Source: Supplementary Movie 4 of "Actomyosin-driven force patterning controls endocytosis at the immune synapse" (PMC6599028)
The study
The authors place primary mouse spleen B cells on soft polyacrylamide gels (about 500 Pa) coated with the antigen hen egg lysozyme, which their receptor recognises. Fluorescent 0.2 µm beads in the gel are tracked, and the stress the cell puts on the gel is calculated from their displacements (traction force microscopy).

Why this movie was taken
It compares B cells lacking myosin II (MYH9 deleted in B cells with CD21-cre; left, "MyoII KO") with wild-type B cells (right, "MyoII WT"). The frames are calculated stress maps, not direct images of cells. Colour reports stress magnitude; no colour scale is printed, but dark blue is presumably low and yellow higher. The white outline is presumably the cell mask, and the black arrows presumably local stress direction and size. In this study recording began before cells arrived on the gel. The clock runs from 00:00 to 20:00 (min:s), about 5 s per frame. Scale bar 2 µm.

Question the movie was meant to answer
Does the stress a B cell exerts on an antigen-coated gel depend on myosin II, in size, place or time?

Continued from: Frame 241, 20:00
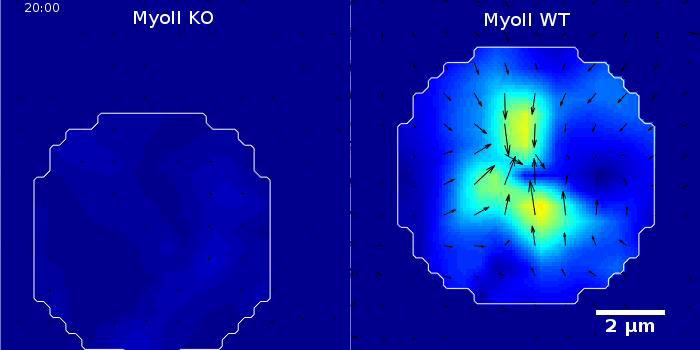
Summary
B-cell receptors bind antigen on the gel, and actomyosin tension transmitted through these links deforms it. The wild-type cell begins with weak, scattered loads at 00:05, makes local paired pulls at 00:50, and first contracts its whole synapse at 01:20. It then contracts in irregular surges until 20:00: strongly at 02:45-04:15, more weakly from about 06:30 to 12:45 with near-complete releases at 06:50 and 09:45, and most strongly at 17:35-17:55. Stress repeatedly returns to two opposed sites, while flanks and deeper patches join or drop out. Opposed pulls meet across a low-stress zone, as expected if one contractile network spans several antigen-bound anchors. Myosin II probably tensions this network, while link failure or motor disassembly releases it; the maps cannot separate these, or show antigen extraction. The knockout cell drifts into view by about 00:20, then produces only faint stress, which recurs on two flanks and never converges. Outward edge peaks in the wild type recur at fixed places for one or two time points and are probably mistracked beads.

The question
Partly. In this pair, stress depends on myosin II in all three respects. In size, wild-type stress after 01:20 averages about ten times the knockout's, if both panels share one linear scale; even the wild-type's weakest moment (06:50) exceeds the knockout's strongest. In place, wild-type pulls converge on the synapse interior, whereas the knockout's faint patches do not. In time, the wild-type cell loads and releases repeatedly, without a clear fixed period (00:50-00:55, 04:15-06:00, 06:50-07:10); the knockout shows no comparable pulse over 20 min. In other work, inhibiting myosin II abolished the integrin-ligand-dependent part of B-cell traction (PMC9142150). The limits are one cell per genotype, no printed scale, masks that may confine the maps, a noisier bead field on the wild-type side, and unverified antigen contact in the knockout. A cell on an antigen-free gel in the study's companion movie also shows scattered patches without convergence, so failed engagement could look similar. Other work argues against a simple signalling defect: B cells lacking myosin IIA responded through the receptor to membrane antigen plus ICAM-1 normally, and genetic loss cut extraction by only about half (PMC5986709).

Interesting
First, one wild-type pulling site stays within about 0.2 µm for 20 min and is loaded at most time points, while the main load opposite it wanders more. It may be a lasting antigen cluster or a preferred site of actomyosin assembly, but where the beads lie also sets where peaks can appear. I am confident of the recurrence, not its cause. Imaging antigen, actin and myosin IIA alongside traction would separate these.

Second, individual sites can collapse within 5 s (00:55) while others stay loaded (12:40), and one deeper site switches fully on and off (09:05-09:55). This could mean bond rupture or clutch slip followed by load transfer, local motor disassembly or, for the switching site, bead misassignment. Confidence is moderate for the collapse, low for the mechanism. Faster imaging with denser beads, antigens of different affinity, and acute myosin inhibition would test it.

Third, the knockout's faint stress keeps returning to two places fixed on the gel, although its outline wanders by almost 2 µm. Weak myosin-independent pulling on stable contacts could do this, as could a lasting offset in bead positions. Confidence is moderate for the recurrence, low for the cause. The wild-type outline is identical in every frame, so it cannot show whether myosin II steadies the cell. Interference reflection or TIRF imaging of contact area and receptor-antigen clusters, with cell-free gel as control, would test this and show whether the knockout engages antigen at all.

